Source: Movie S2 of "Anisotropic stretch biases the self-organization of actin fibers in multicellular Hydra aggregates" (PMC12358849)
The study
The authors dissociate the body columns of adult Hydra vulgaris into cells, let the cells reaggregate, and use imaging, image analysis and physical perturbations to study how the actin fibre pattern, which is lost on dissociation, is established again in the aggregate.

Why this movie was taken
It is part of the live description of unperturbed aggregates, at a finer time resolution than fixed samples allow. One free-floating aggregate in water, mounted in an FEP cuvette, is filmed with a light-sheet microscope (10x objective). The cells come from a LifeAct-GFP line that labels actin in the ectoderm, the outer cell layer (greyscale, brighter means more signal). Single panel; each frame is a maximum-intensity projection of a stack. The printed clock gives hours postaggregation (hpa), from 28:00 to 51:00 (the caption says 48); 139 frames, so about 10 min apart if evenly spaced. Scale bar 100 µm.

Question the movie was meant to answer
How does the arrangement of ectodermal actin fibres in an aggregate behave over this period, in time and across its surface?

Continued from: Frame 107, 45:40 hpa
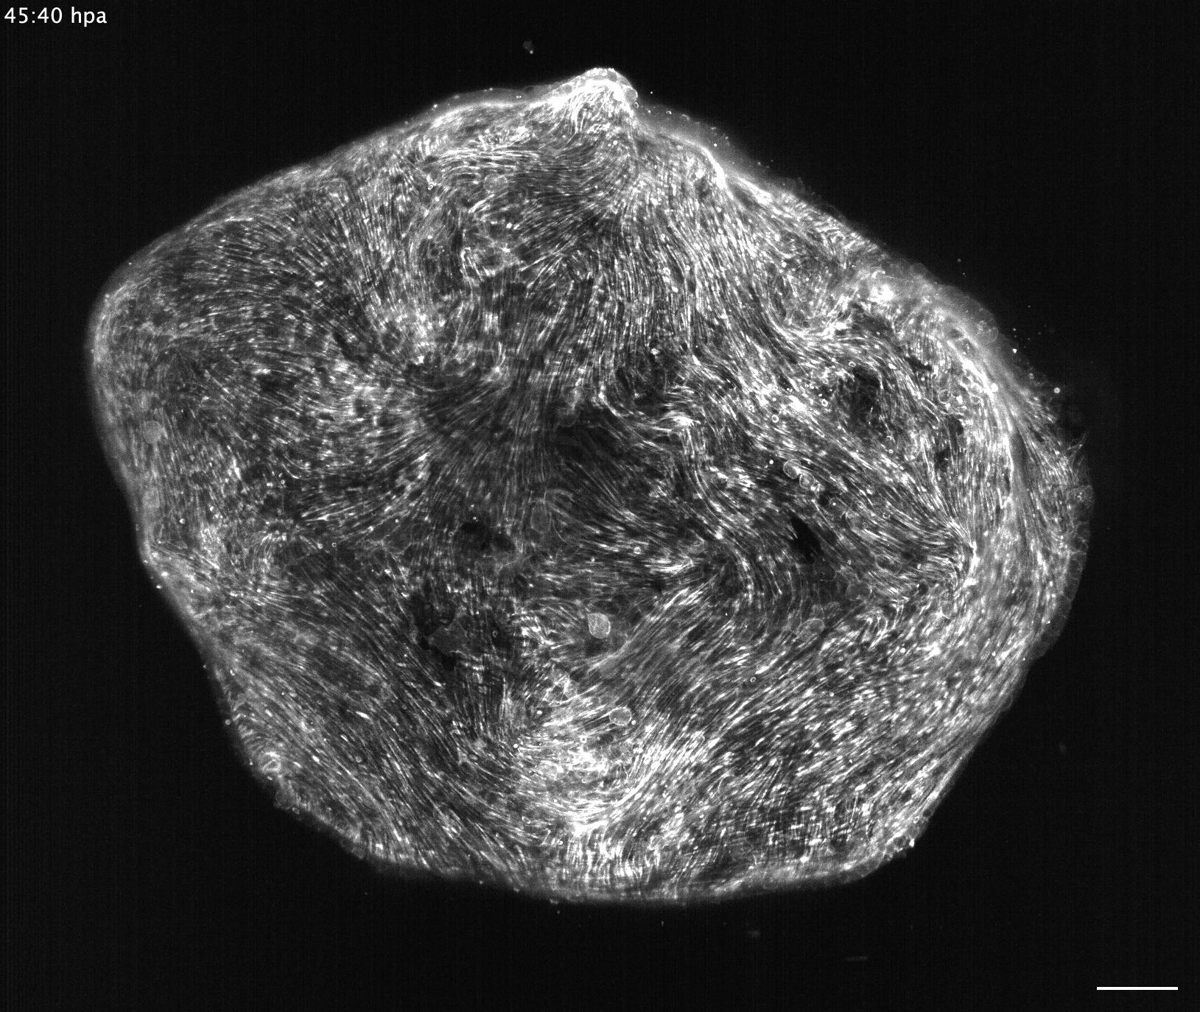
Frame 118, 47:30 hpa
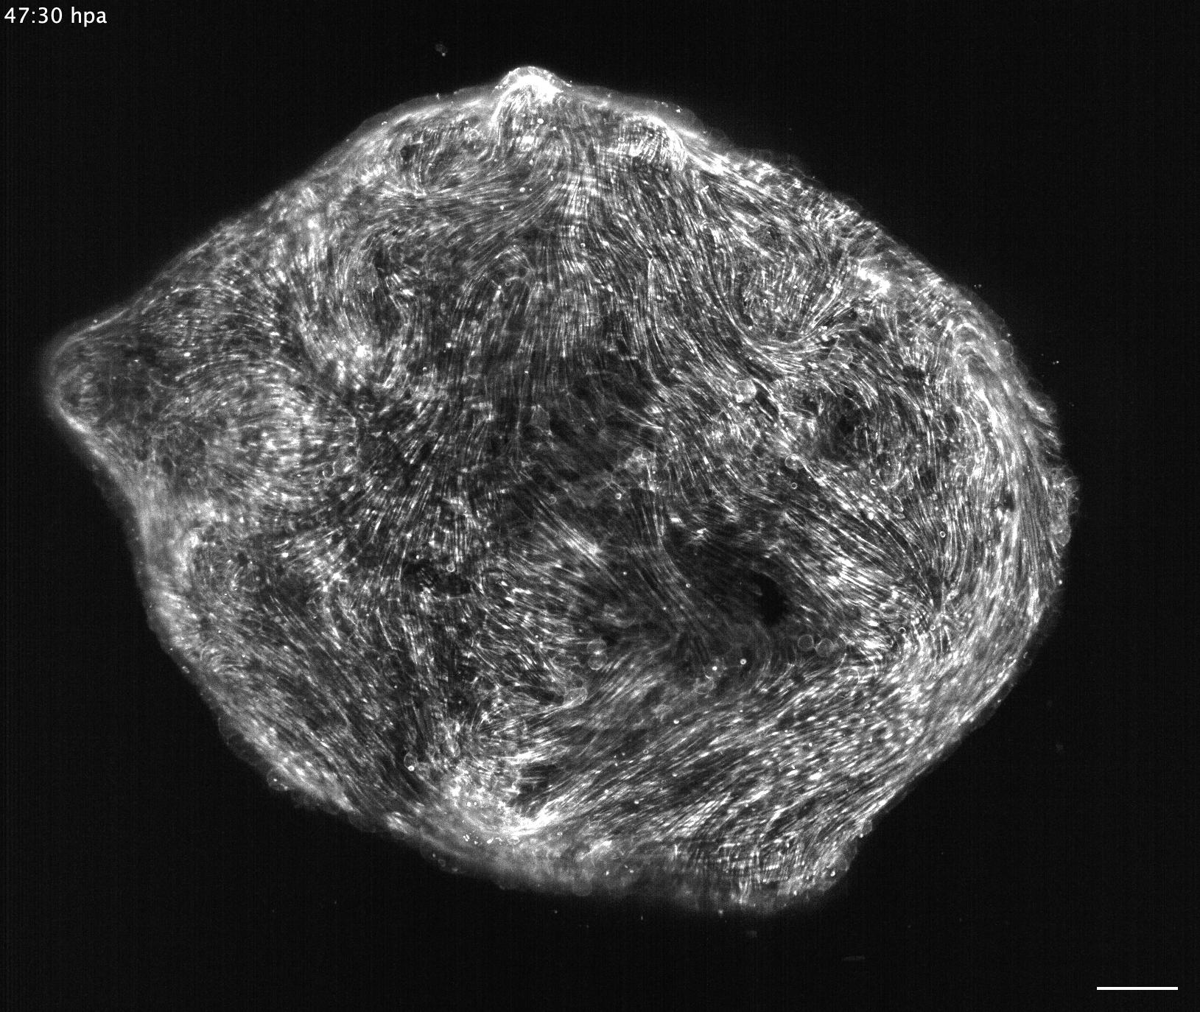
The ectodermal cells keep pulsing, but two protrusions now keep their place through the pulses. Between 45:40 and 46:40 the blunted tip pushes out again by roughly 55 µm, about half of it in the first 10 minutes, and by 47:30 it is a narrow nipple with bright fibres curving around its base. These myonemes may act like a constricting ring, with lumen fluid filling the tip. The dome's summit flattens at 47:10, yet fibres converge on a re-formed peak at 47:30. That strengthens the case for a second focus, though not for any head or foot fate.

The projected area peaks near 46:50, about half as large again as at 28:00, so long-lasting inflation has accompanied the pulses.

The lower patch compacts into a bright whorl at 46:20 to 46:40, then spreads by 47:10. Tissue around the dark gap sinks and dims at 46:40, is sharp again by 46:50, and dims once more at 47:30, so its fibres were hidden, not lost. The summit, gap and patch all shift toward the tip's side, so some turning is likely.

At the lower edge, a small domain still lies steeply across the neighbouring streams. The small gaps between pinch and patch have shrunk, suggesting strain had opened them.

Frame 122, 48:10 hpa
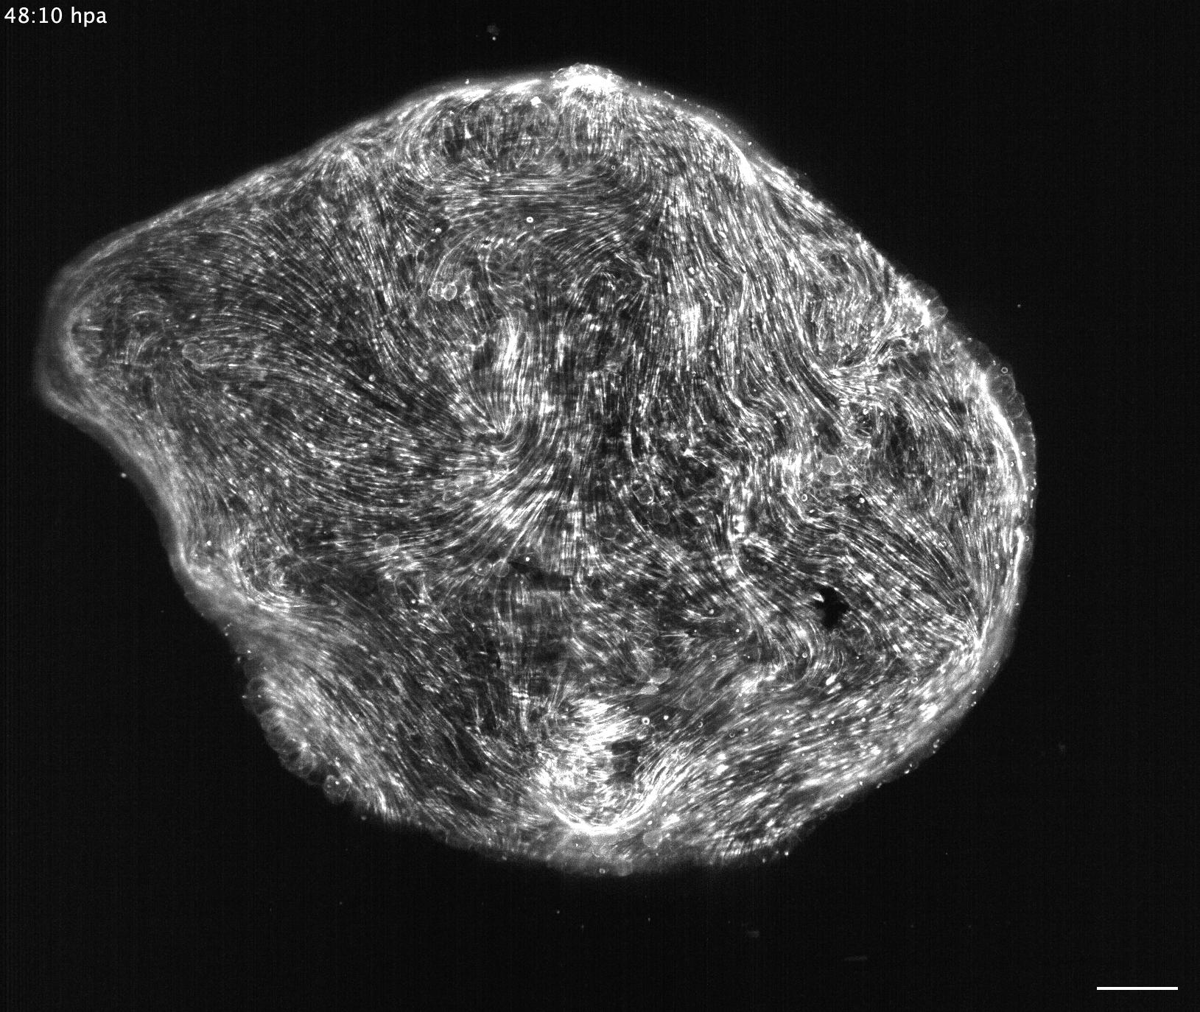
The ectodermal cells relax the contraction around the protruding tip and again shift the strain elsewhere. Between 47:30 and 47:40 the bright arcs at the tip's base spread into long streams and the nipple becomes a broad lobe, which fits release of the suspected constricting ring. Myonemes then pinch the flank below, deepening a dent by 48:10. Beside it, pale cell outlines stand beyond the fibres, as expected if shortening makes cells taller or slackens the surface.

The tissue around the dark gap sharpens by 47:40, while the area beneath the dome sinks and dims until it recovers at 48:10. Its fibres return with sharp bends, so the mismatch there survives. The summit flattens but keeps its bright focus; its peak therefore depends on contraction.

The summit and dark gap shift about 70 µm away from the tip's side, reversing the earlier drift, while the far flank draws in. Uneven stretch and some turning probably combine. The lower patch compacts again into a curved bundle, still without clear lasting order.

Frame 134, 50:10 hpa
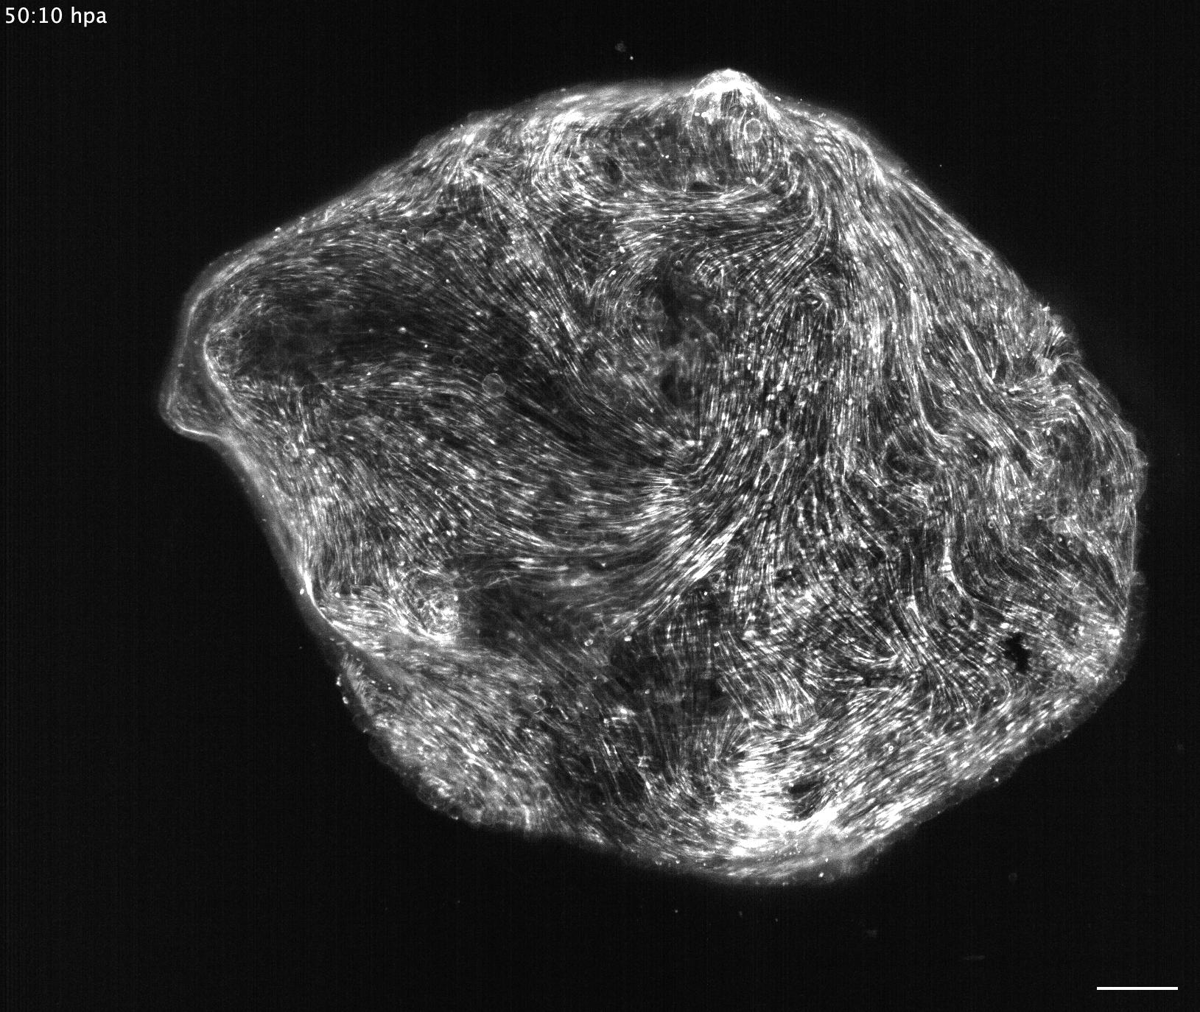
The ectodermal cells keep a largely conserved fibre pattern through some of the strongest deformations so far, with no clear further gain in order. At 48:20 the dome tilts and a dim hollow opens above the lower edge. By 48:50 the tip has pulled back about 30 µm and the summit has flattened, and 10 minutes later both extend again. Such speed and recovery fit joint myoneme shortening and elastic return.

On the far-flank side of the lower patch, long parallel streams were already present at 48:10 and stay. The patch itself remains compact and bright for most of the interval, so not all its contractions are brief. The tissue between it and the central bend still mixes directions.

The pinched flank fills out by 48:30 and a mild crease returns by 50:10, while the summit re-forms as a small cap. Its converging fibres strengthen the case for a lasting second focus, with arcs around the fibre-poor area beneath it.

The jump of the whole aggregate between 50:00 and 50:10 is a field shift and says nothing about the tissue. With it removed, the dark gap has still moved toward the far flank since 48:10, as turning or uneven stretch would produce. The tip's interior dims, probably by sinking, hiding its focus.

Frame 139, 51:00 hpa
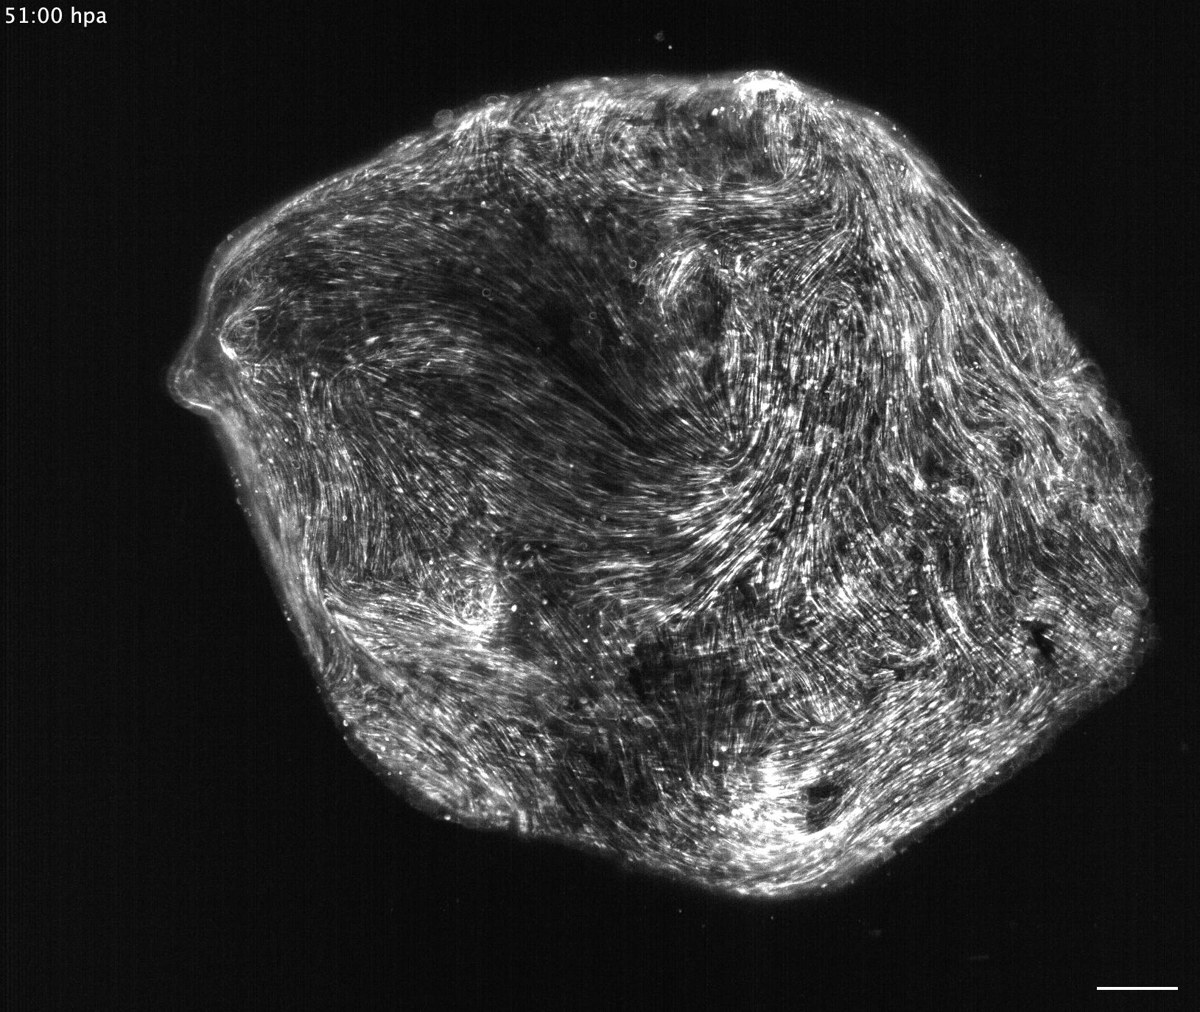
The ectodermal cells go through one more strong contraction and recovery, and their fibre pattern again outlasts it. By 50:30 the summit flattens, tissue at the centre dims while fibres at the central bend compact, and the far flank stretches outward into a sharp corner on which LifeAct-marked fibres converge, with a dent above it. By 50:40 the summit cap and rounded flank are back. Shortening at the centre probably pushes lumen fluid into the flank, and tension draws fibres toward the corner. That convergence is brief, unlike the summit focus.

The tip narrows into a nipple, and long fibres are clear again between it and the central bend, supporting sinking over actin loss at 50:10. The summit moves roughly 45 µm toward the far flank while the outline's outer limits end within about 10 µm of where they began, so turning or local strain explains this better than drift of the whole aggregate.

At the end, long streams cross most of the visible surface, yet sharp bends, whorls and fibre-poor areas remain. Order has thus spread from patches to large domains without a single visible body axis, and neither protrusion's fate is shown.

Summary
Ectodermal epitheliomuscular cells of a Hydra aggregate build basal contractile actin bundles (myonemes) and link them from cell to cell. At 28:00 hpa LifeAct showed short bundles, parallel only within small patches. By 31:00 many cells beside the central patch shared long streams, and these merged into large curved fields and a straight band by 38:40. Local fibre alignment rose gradually until about 40:00 and then levelled off. Neighbour matching probably drove this, perhaps helped by tension. The central patch, where cell outlines dominated, lagged until at least 48:10.

Meanwhile the aggregate swelled: its projected area grew by about half between 28:00 and 46:50, then stopped growing. Brief pulses were visible from about 31:30 and became much stronger from about 40:00. Regions dimmed, compacted or bulged and often recovered within 10-20 minutes, as expected if myonemes shorten and move lumen fluid. The same fibre courses mostly returned, so contraction strained the network without visibly rewiring it. The protruding tip and the dome's summit kept recurring foci where fibres converge. At 51:00 long streams covered most of the visible surface, but sharp bends, whorls and fibre-poor areas remained.

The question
The movie answers this partly. On the visible face, fibre order grows gradually from small patches into large domains, mainly between 28:00 and about 40:00, and unevenly: fibres beside the central patch align first, while the patch lags. Mismatches persist at foci and bends. Comparing 28:00 with 38:40 shows the gain most clearly; 42:20, 45:40 and 51:00 show large-scale order surviving deformation. A common direction across the whole face stays weak, and no single body axis is visible by 51:00.

The far side is unseen and only one aggregate is shown. The dark gap travels across the face, especially after about 45:00, so turning or uneven stretch changes which surface is visible late on. The projection also mixes apical and basal actin. Swelling and alignment rise together, so the movie cannot separate neighbour coupling from stretch or chemical signals.

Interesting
1. Pulses were already present while streams were forming, but grew stronger as they lengthened. Linked myonemes may let cells contract together, or greater lumen pressure may make the same contractions more visible. I am fairly sure of the trend, unsure of the cause. Faster imaging with a calcium reporter, with and without myosin inhibition, could test it.

2. Fibre foci coincide with two recurring protrusions, the tip (focus seen by 34:00) and the summit (fibres gathering from about 37:30, a bright point by 42:10). In regenerating fragments, contractions focus strain at such sites, mainly the future head (PMC11925399). Here they might become head or foot sites, or simply be weak points where fluid pushes out. The association is fairly clear, the fate unknown. Following aggregates to polyps with a Wnt3 reporter, and lowering lumen pressure, would help.

3. The central patch kept conspicuous cell outlines and repeatedly compacted while neighbouring cells had aligned. Its cells may assemble myonemes late, or apical actin may hide the basal fibres; brief contraction also makes outlines stand out. My confidence is low to moderate. Separating apical and basal layers in the original stacks, and labelling matrix, could decide.

